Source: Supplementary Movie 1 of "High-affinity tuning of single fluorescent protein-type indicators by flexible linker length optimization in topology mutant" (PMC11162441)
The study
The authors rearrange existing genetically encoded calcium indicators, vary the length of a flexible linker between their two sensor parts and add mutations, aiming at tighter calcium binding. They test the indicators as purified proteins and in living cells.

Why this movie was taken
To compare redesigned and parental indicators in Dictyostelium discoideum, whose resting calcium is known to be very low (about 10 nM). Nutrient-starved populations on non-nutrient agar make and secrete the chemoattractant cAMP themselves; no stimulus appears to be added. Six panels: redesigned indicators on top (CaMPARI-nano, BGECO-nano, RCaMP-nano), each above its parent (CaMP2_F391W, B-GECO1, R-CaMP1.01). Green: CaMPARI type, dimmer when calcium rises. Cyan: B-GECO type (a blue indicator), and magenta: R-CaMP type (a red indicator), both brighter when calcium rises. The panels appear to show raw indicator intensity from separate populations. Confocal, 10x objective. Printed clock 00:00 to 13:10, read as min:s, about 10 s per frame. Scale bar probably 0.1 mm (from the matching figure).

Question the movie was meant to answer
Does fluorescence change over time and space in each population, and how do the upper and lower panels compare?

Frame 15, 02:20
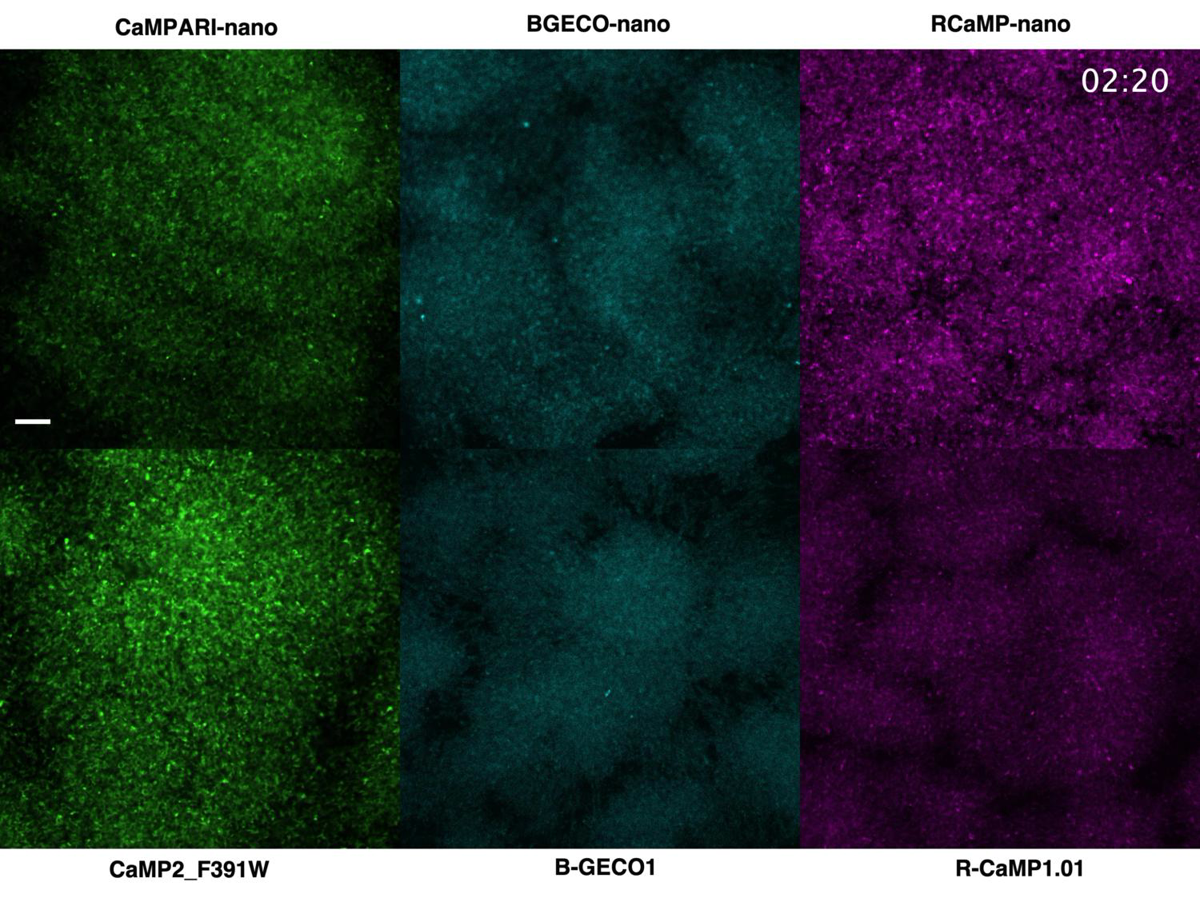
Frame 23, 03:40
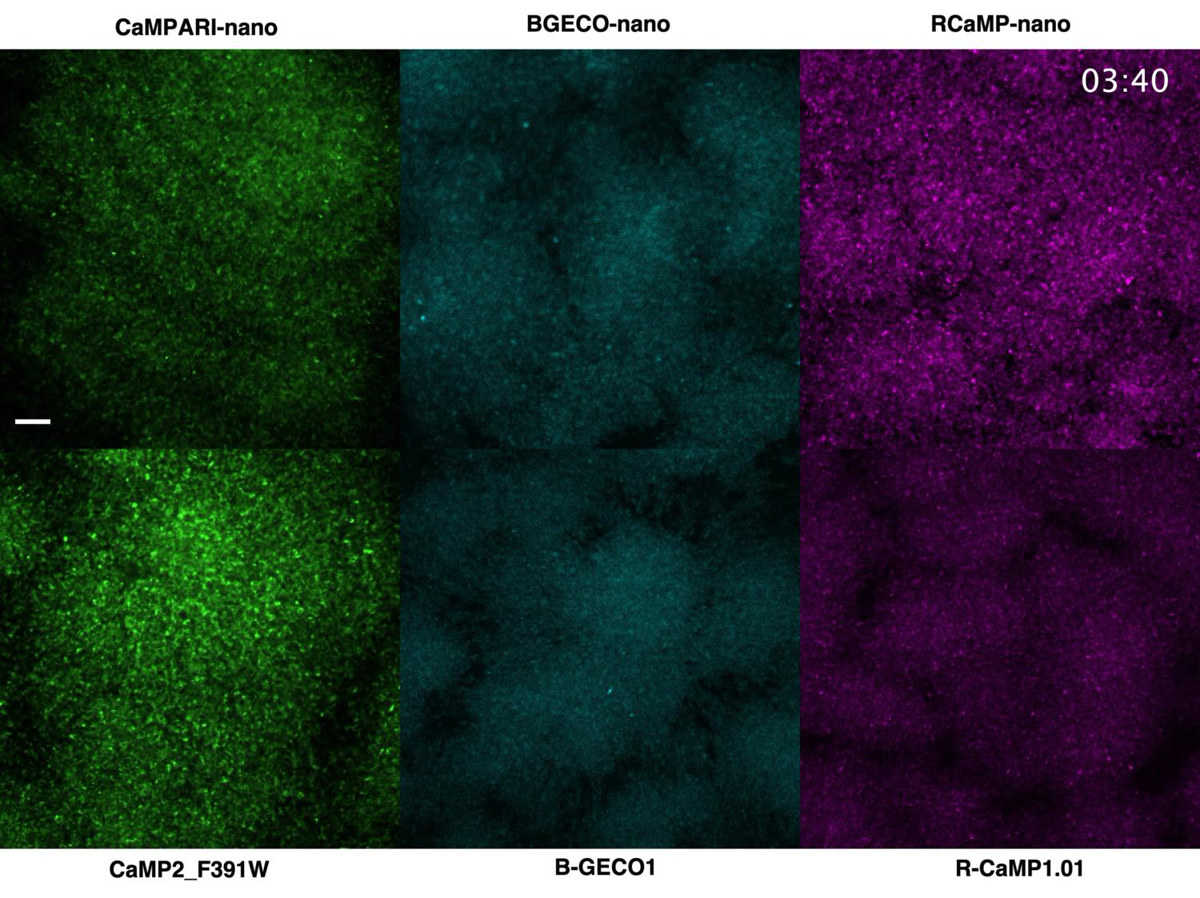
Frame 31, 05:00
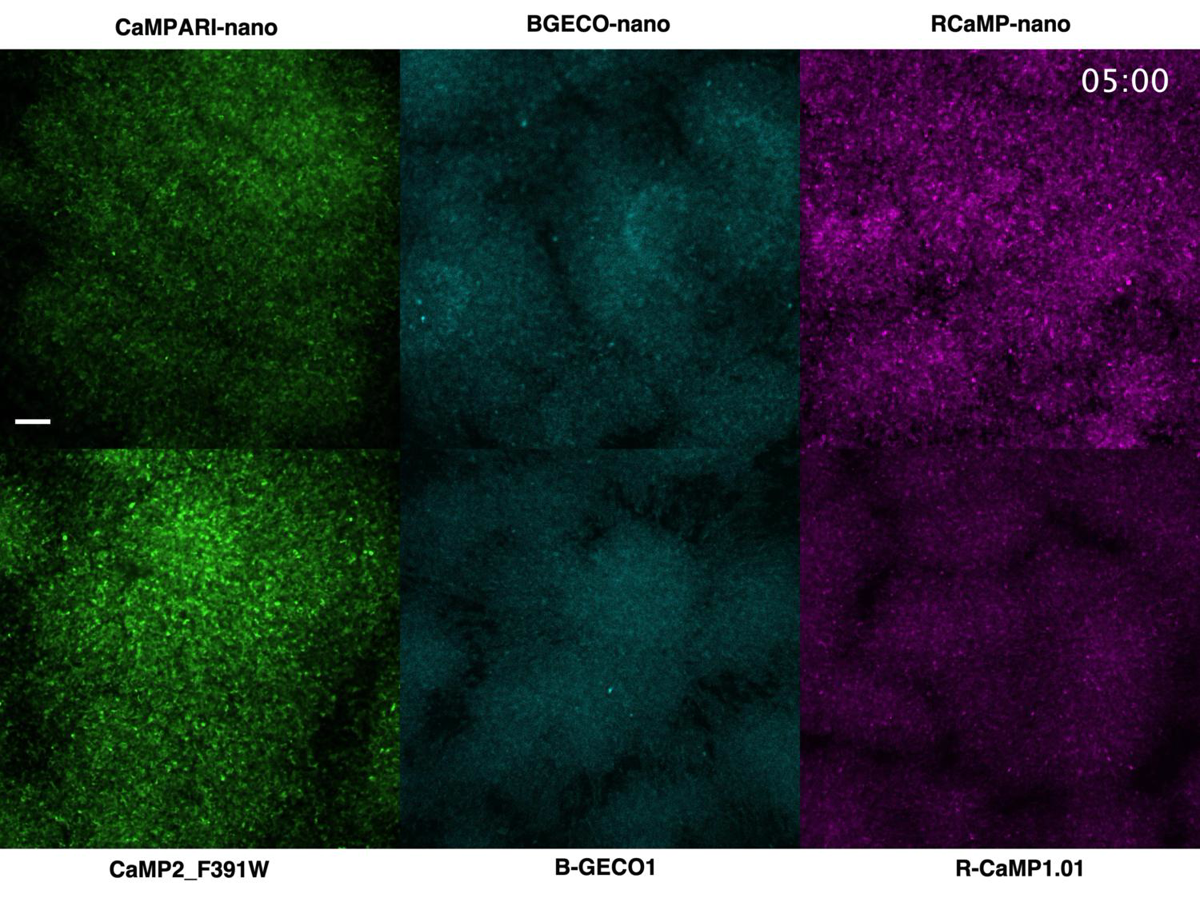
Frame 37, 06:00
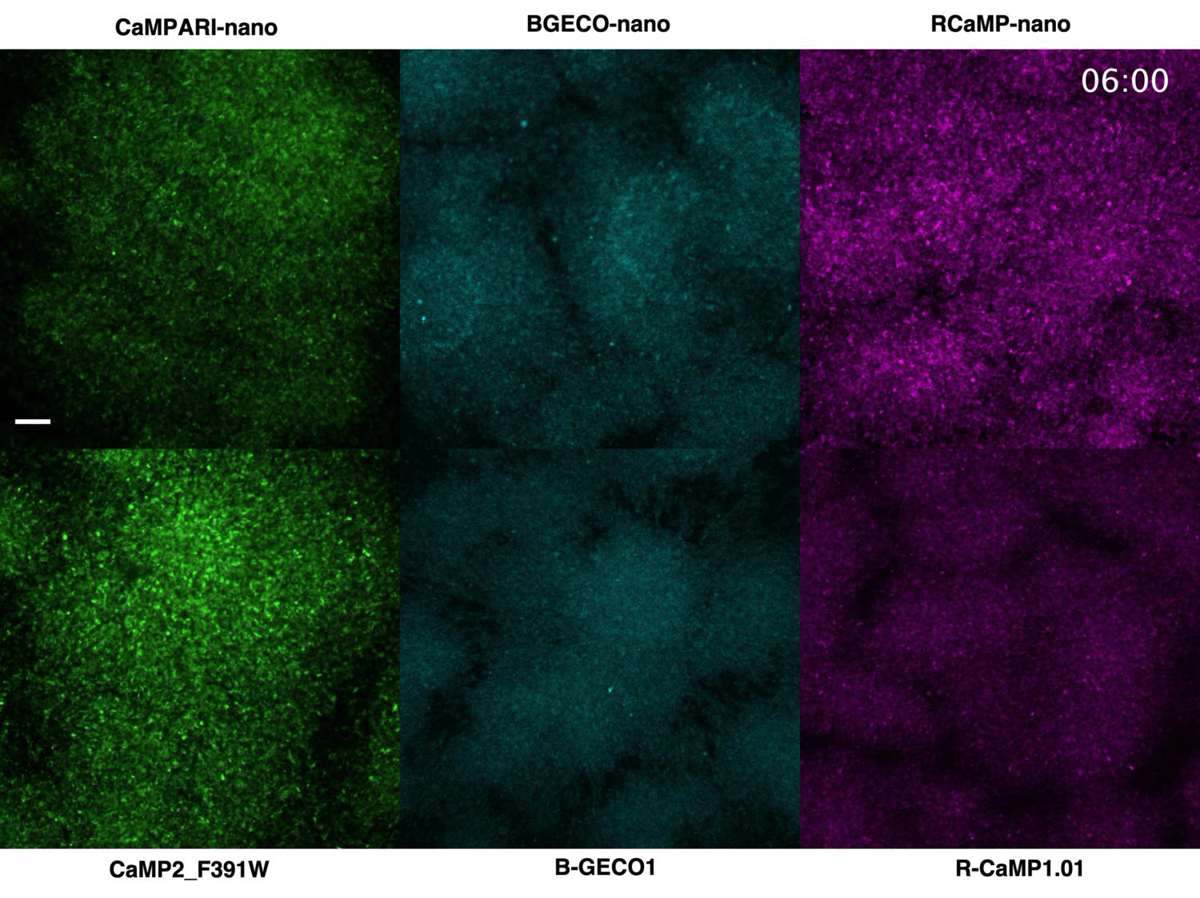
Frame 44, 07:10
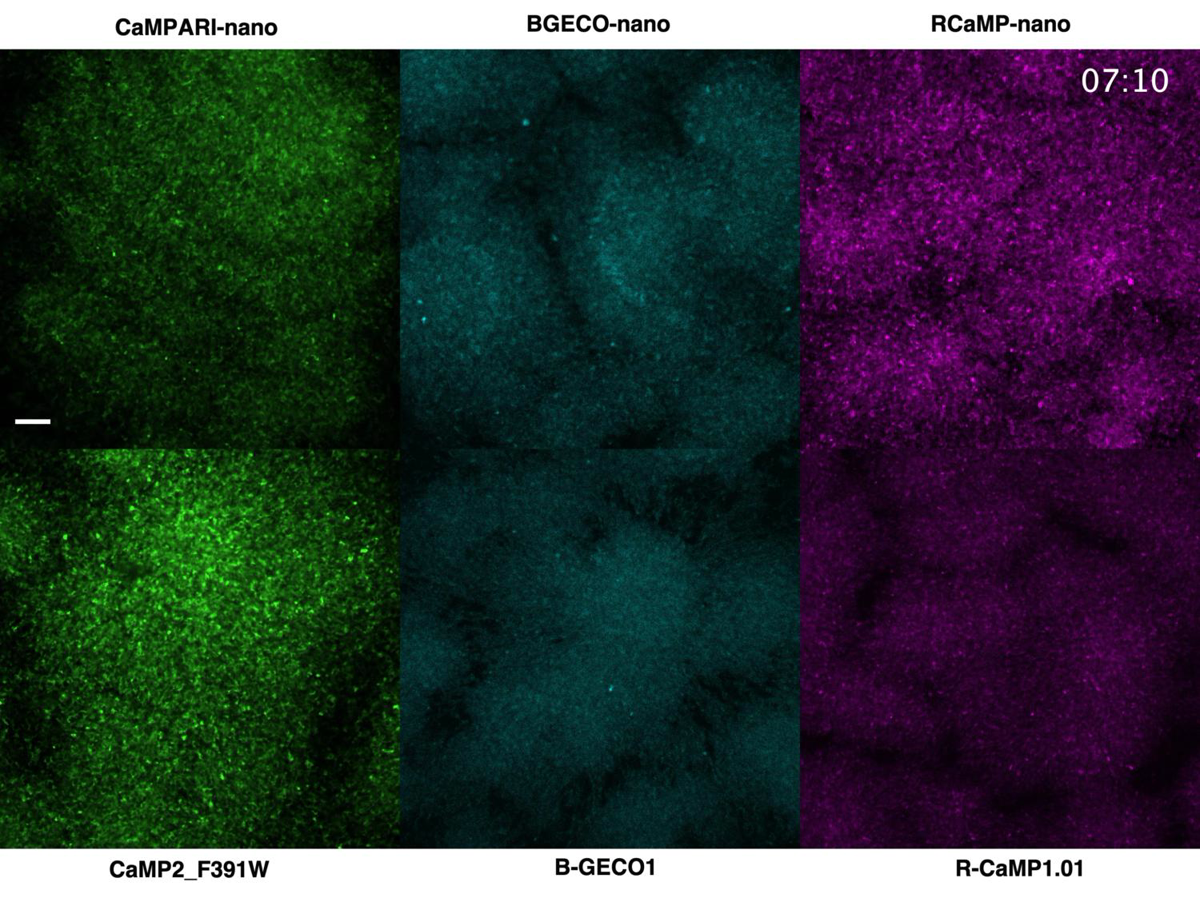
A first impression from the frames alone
Two separate RCaMP-nano sources draw closer in phase over three cycles with no visible front linking them. The right-hand source fires near 01:40, 07:20 and 12:00; the lower right group fires near 04:00, 08:30-08:40 and 12:40. The lag therefore shrinks from about 140 s to 70-80 s to 40 s. The left-middle group follows the lower right one by a steadier interval of about 40 s in the first two cycles, although it lies across the lawn. Inference: either the lower right group is a faster independent oscillator drifting past the right-hand one, or sources are being pulled together by cAMP that rises too weakly to show as a calcium front. The notes call the order repeated and driven by one source, but a shrinking lag does not fit simple triggering at a fixed distance and wave speed.

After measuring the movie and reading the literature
Neighbouring amoeba centres start their own calcium rings
In one lawn of starving slime-mould cells, two neighbouring groups each started their own calcium rings in all three rounds seen, and the delay between them fell by about half once; three rounds are too few to tell separate rhythms from weak mutual pulling.

What cannot be tested comes first. Separating independent rhythms from weak coupling needs many cycles and a view of cAMP between the groups. This file gives one pair, three firings each, two intervals.

Starving Dictyostelium cells release cAMP in pulses that neighbours relay, with a calcium rise in each relaying cell. In the RCaMP-nano panel the right-hand and lower right groups both start rings. In 3 of 3 cycles the lower right group lights up as an isolated blob while the right-hand ring is still 86, 80 and 64 px away, and the two rings meet about 5-9 frames later. Simple triggering by the visible calcium front is therefore rejected for this pair. The reader's "no visible front" is wrong: rings are plain after smoothing, although both stop at a cell-poor trough on the direct line.

Onsets are frames 9, 43, 66 and 23, 50, 72, so lags are 14, 7 and 6 frames; half-rise fits give 13.8, 6.6 and 6.2. The first halving is robust. The third lag is not: automatic centres give 11.8, 8.2, 6.2, a fixed centre gives about 0-1, and peak brightness at the old spot gives about 3-6. I prefer onset because the right-hand focus moved about 20 px, but the reader's continued shrinkage is only weakened, not disproved.

First intervals differ (34.2 against 26.9 frames) and second ones nearly match (22.8 against 22.5). The match counts against pure independence. So does the left-middle group's 4.6 and 4.4 frame lag in the first two cycles; its third value, 6.3, comes from a cut-off trace.

The other movies do not show steady convergence. In Movie 2 lags grew from first to second cycle in 3 of 3 pairs; one later shrank and one site had no third firing of its own. In Movie 3 one pair reversed order. These are different indicators and lawns, so they illustrate, not prove, what the RCaMP-nano pair does.

I put separate, quickening centres at 0.65, coupling at 0.17 and an earlier shared reset at 0.12. Why they quicken is untested; crowding fits the lower right but not the right source, whose baseline is flat.

Fig. 2a already plots RCaMP-nano regions with unequal intervals and changing order, without comment; Figs 3 and 4 and the supplementary traces add no source timing. Many circular sources with variable periods, rising frequency and takeover by faster patterns are published (PMC10027319; PMC6408547). What is left is one lag table, of low interest.

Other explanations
1. Weak coupling by cAMP below the calcium threshold, about 0.17. For: second intervals match within 0.3 frame and lag nearly settles by onset. Against: 2 intervals only; lags first grew in 3 of 3 Movie 2 pairs. Untested: no cAMP signal in this panel.

2. Shared reset by a wave before frame 1, then recovery at local rates, about 0.12. For: Movie 2 sites restart within 0-3 frames of each other and then spread. Untested: earlier frames are not in the file.

3. Triggering by the right-hand calcium front, about 0.03. Against: 3 of 3 firings come while that front is 64-86 px away; a journey of 88-128 px would take about 19-28 frames (speed measured in other directions, not across the gap).

4. Artefact, about 0.03 for the first drop. The third lag depends on method.

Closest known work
Nearest: PMC10027319 (eLife 2023; passages opened). Same: early waves come from many circular sources, cells meet them at variable periods (5-9 min), frequency rises, frequent spirals override slower circular waves. Differs: cAMP reporter; no pairwise lag across a gap in the passages read. It also argues against rising cell density as the cause of quickening.

PMC6408547 (Sci Rep 2019; passages opened). Same: centres in dense areas with a range of frequencies, faster ones dominate. Differs: simulation.

PMC9300675 (search result only; not opened): calcium waves in early development.

Left as new: only the lag table for one pair, seen with a calcium indicator.

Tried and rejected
Automatic centres picked the gap edge for the right source in cycles 1-2, replaced by cycle-specific centres. Fixed-centre radius fits failed in cycle 3 when the focus moved. The front-distance test in a check used a filter that missed thin rings (it returned 325 px once); a check replaced it. Automatic new-blob detection in Movie 2 missed some onsets; fixed boxes at three thresholds replaced it. Drift and duplicates were rejected. Movie 3 calcium was not quantified after a script error. Crowding as a general cause was dropped because the right source's baseline is flat.

